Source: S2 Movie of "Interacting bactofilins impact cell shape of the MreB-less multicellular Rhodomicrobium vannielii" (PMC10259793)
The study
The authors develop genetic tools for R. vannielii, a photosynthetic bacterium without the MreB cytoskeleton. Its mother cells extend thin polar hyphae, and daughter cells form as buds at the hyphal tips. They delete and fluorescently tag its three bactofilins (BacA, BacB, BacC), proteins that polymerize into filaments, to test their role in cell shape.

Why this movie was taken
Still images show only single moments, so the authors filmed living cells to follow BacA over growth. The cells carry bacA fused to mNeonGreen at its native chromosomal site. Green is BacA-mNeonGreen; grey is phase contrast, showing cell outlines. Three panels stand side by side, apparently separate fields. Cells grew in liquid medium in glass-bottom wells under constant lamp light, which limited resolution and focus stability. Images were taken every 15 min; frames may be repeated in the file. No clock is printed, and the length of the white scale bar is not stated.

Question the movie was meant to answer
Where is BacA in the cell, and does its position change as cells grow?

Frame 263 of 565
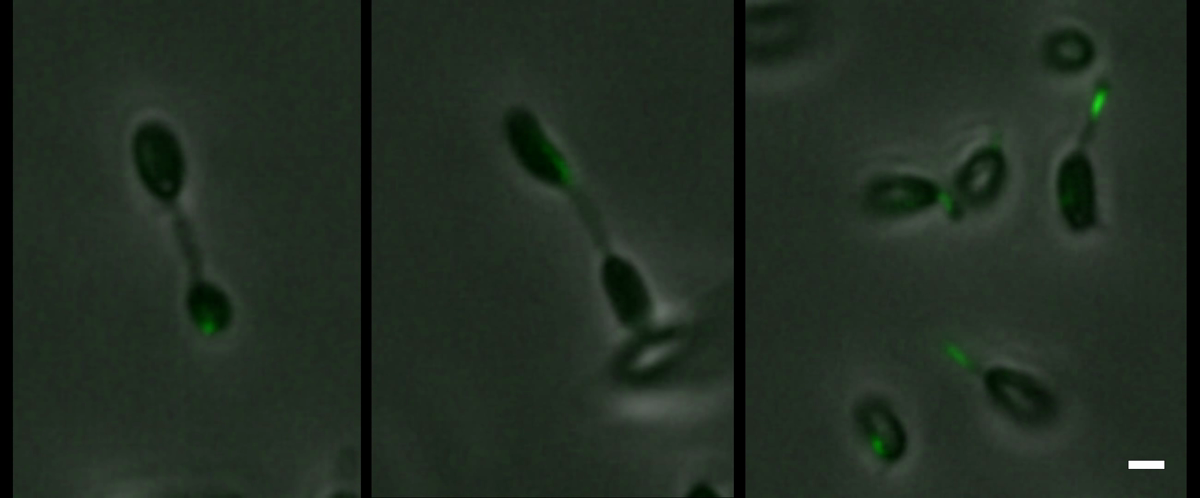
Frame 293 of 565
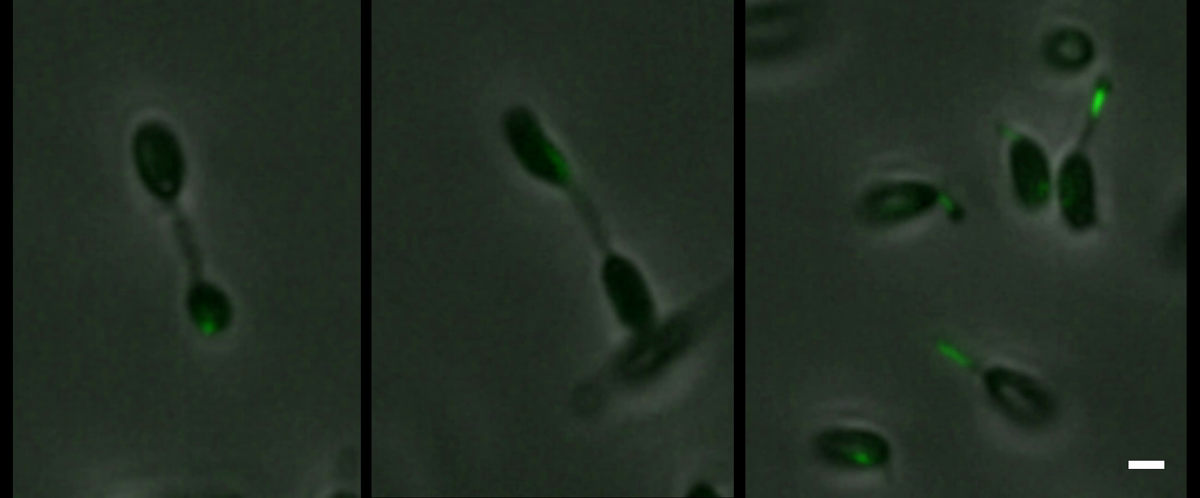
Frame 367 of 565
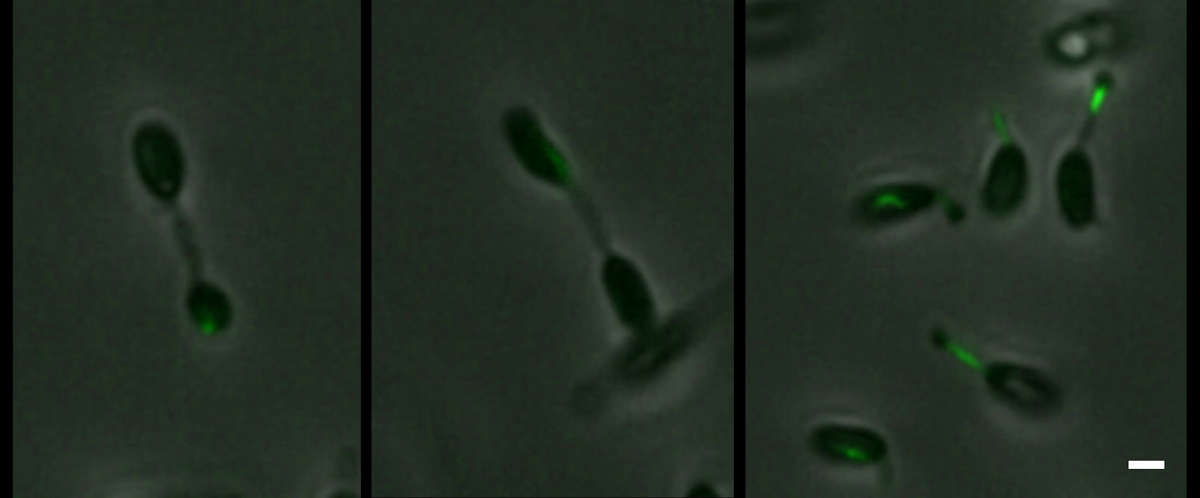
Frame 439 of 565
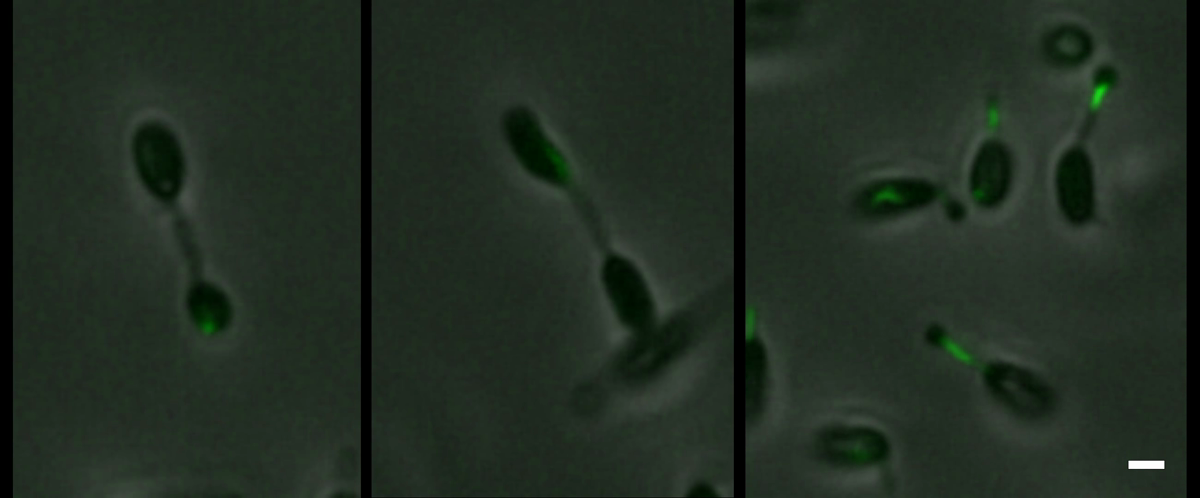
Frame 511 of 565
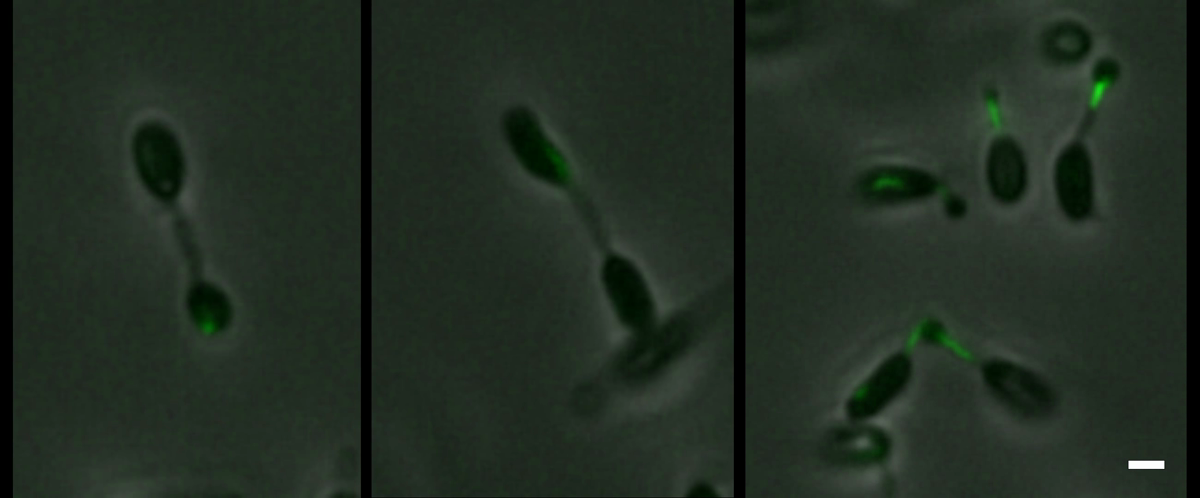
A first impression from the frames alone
A bright, sometimes curved BacA filament assembles inside a mother body while its hypha loses BacA. Seen: faint body signal sharpens into a streak by about frame 307, brightens, and then alternates between straight and arched forms until the end. Over the same period BacA in the short hypha falls to about half. This is opposite to the outward movement in the other hyphae. Inference: BacA may be drawn back from the hypha or newly polymerized along the mother's envelope, perhaps ahead of a second growth site, or an assembly may have failed to be exported. The arch could mean a flexible filament or bundle following the envelope, seen as the cell rolls. Focus alone fits poorly because body and hypha change in opposite directions.

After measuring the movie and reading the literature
BacA streak brightens in mother as hypha dims
In one of six budding or bud-forming bacteria followed, a bright streak of the scaffold protein BacA appeared in the mother cell and the protein in its short hypha fell to about half, while its bud hardly grew; whether protein moved between the two places is untested.

The tests that would settle the cause (a z-stack, photoconversion or recovery after bleaching) cannot be made from this file, so movement of BacA between hypha and mother is untested.

Rhodomicrobium mother cells push out a hypha and make a daughter as a bud at its tip. In the left and middle panels BacA travels outward, behind the tip and then at or in the enlarging bud. One of six budding or bud-forming cells behaves differently.

What is seen is clear. From about frame 303 a streak appears in the mother and its peak rises from 24 to 58 and then 67 display units. BacA in the hypha goes from 47 to 40 to 22, much of it in one 15-minute step near frame 360. The streak is bowed in most images and straighter in others, but by only a few pixels. Other hyphae brighten, against bleaching.

Focus needs more care than the first reader gave it. This cell had stood on end and tipped over, and tilt can brighten one end while dimming the other. Steady body sharpness and a bud that stays dark beside the dimming hypha argue against it, but a filament that turned into view remains possible (about 20%). Summed body signal cannot decide: it also rose in two neighbouring bodies with no comparable streak.

The first reader missed a bud on this hypha. From frame 295 it hardly grows, while four other measurable buds do. When it stalled is not resolved. Because cells without BacA reproduce and grow normally, losing BacA probably did not stall it.

Was BacA drawn back? The streak was already bright about two hours before the hyphal step, which speaks against that loss as its main source. At the step itself the hypha falls as the body rises, as some exchange would give. A shared mobile pool is my leading inference (45%), with independent changes at 30%. A neighbour that seemed to make the opposite swap does not help: its hypha was brightening beforehand and the cell was rolling. No outgrowth appears at the streak.

The paper already shows curved filaments and rings in mother bodies, including a short-hypha cell and a budding cell, and mother signal in many budding cells. Its text says the movie suggests BacA stays with hyphal tips; this cell is an exception. In Hyphomonas, BacA relocates through the cycle and has a mobile fraction. What is left as new is the time order in a single cell.

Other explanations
1) Independent changes: new or diffuse BacA polymerizes in the body, hyphal polymer is lost separately, ~30%. For: timing mismatch. Against: coincident step at 355-363. 2) A filament already in the body comes into view as the cell settles or rolls, with tilt dimming the hypha, ~20%. For: the cell had been tipping; a neighbour's patch appears abruptly between 390 and 397 as that cell turns; the body still drifts and its phase centre still varies. Against: constant edge sharpness, bud in focus, change sustained for ~7-8 h. The first reader's claim that opposite changes exclude focus is wrong for a tilting cell. 3) Preparation of a second growth site, ~3%: no outgrowth by the end, ~8.7 h after the streak appears. 4) Overlying hypha, bleaching or display scaling, ~2% together: no extra phase outline, constant background, neighbours brighten. Separate question: loss of BacA causing the bud stall is unlikely, since bacA deletion does not impair reproduction or growth and bud growth is already slow before the hyphal step.

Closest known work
PMC10259793 (source, opened): same strain and same mother-body filaments, as stills. PMC10945521 (opened; Hyphomonas BacA-YFP time-lapse): BacA moves from stalk base to bud neck; 20-40% mobile molecules; possible reshuffling; BacD sometimes at bud neck and in mother. Same: dynamic relocation between compartments. Differs: outward relocation in the normal cycle, foci rather than a long body streak. Left as new: only the time order in one cell (body streak up, hypha down, bud stalled). PMC4627819, PMC12364344, PMC11702518: abstracts only. None of six searches gave a title or abstract on loss from hypha with build-up in the mother.

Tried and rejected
Body sums as a measure of BacA amount: rejected after the neighbour bodies rose without a comparable streak; this withdraws my earlier integrated-signal argument and transfer budget. Reverse swap in the neighbour (body patch 76 at frame 400, 24 at 460; hypha sum 16.6k to 28.9k): rejected as evidence, since the hypha had already risen from 8.0k at 310 to 21.0k at 385 and the cell was rolling. Body signal before ~263: cell tipping. Bud areas before 295: mask merges. Left and middle panels as simultaneous controls: frozen. Arch versus position or focus: no significant correlation. Micrometre scale: bar length unstated.

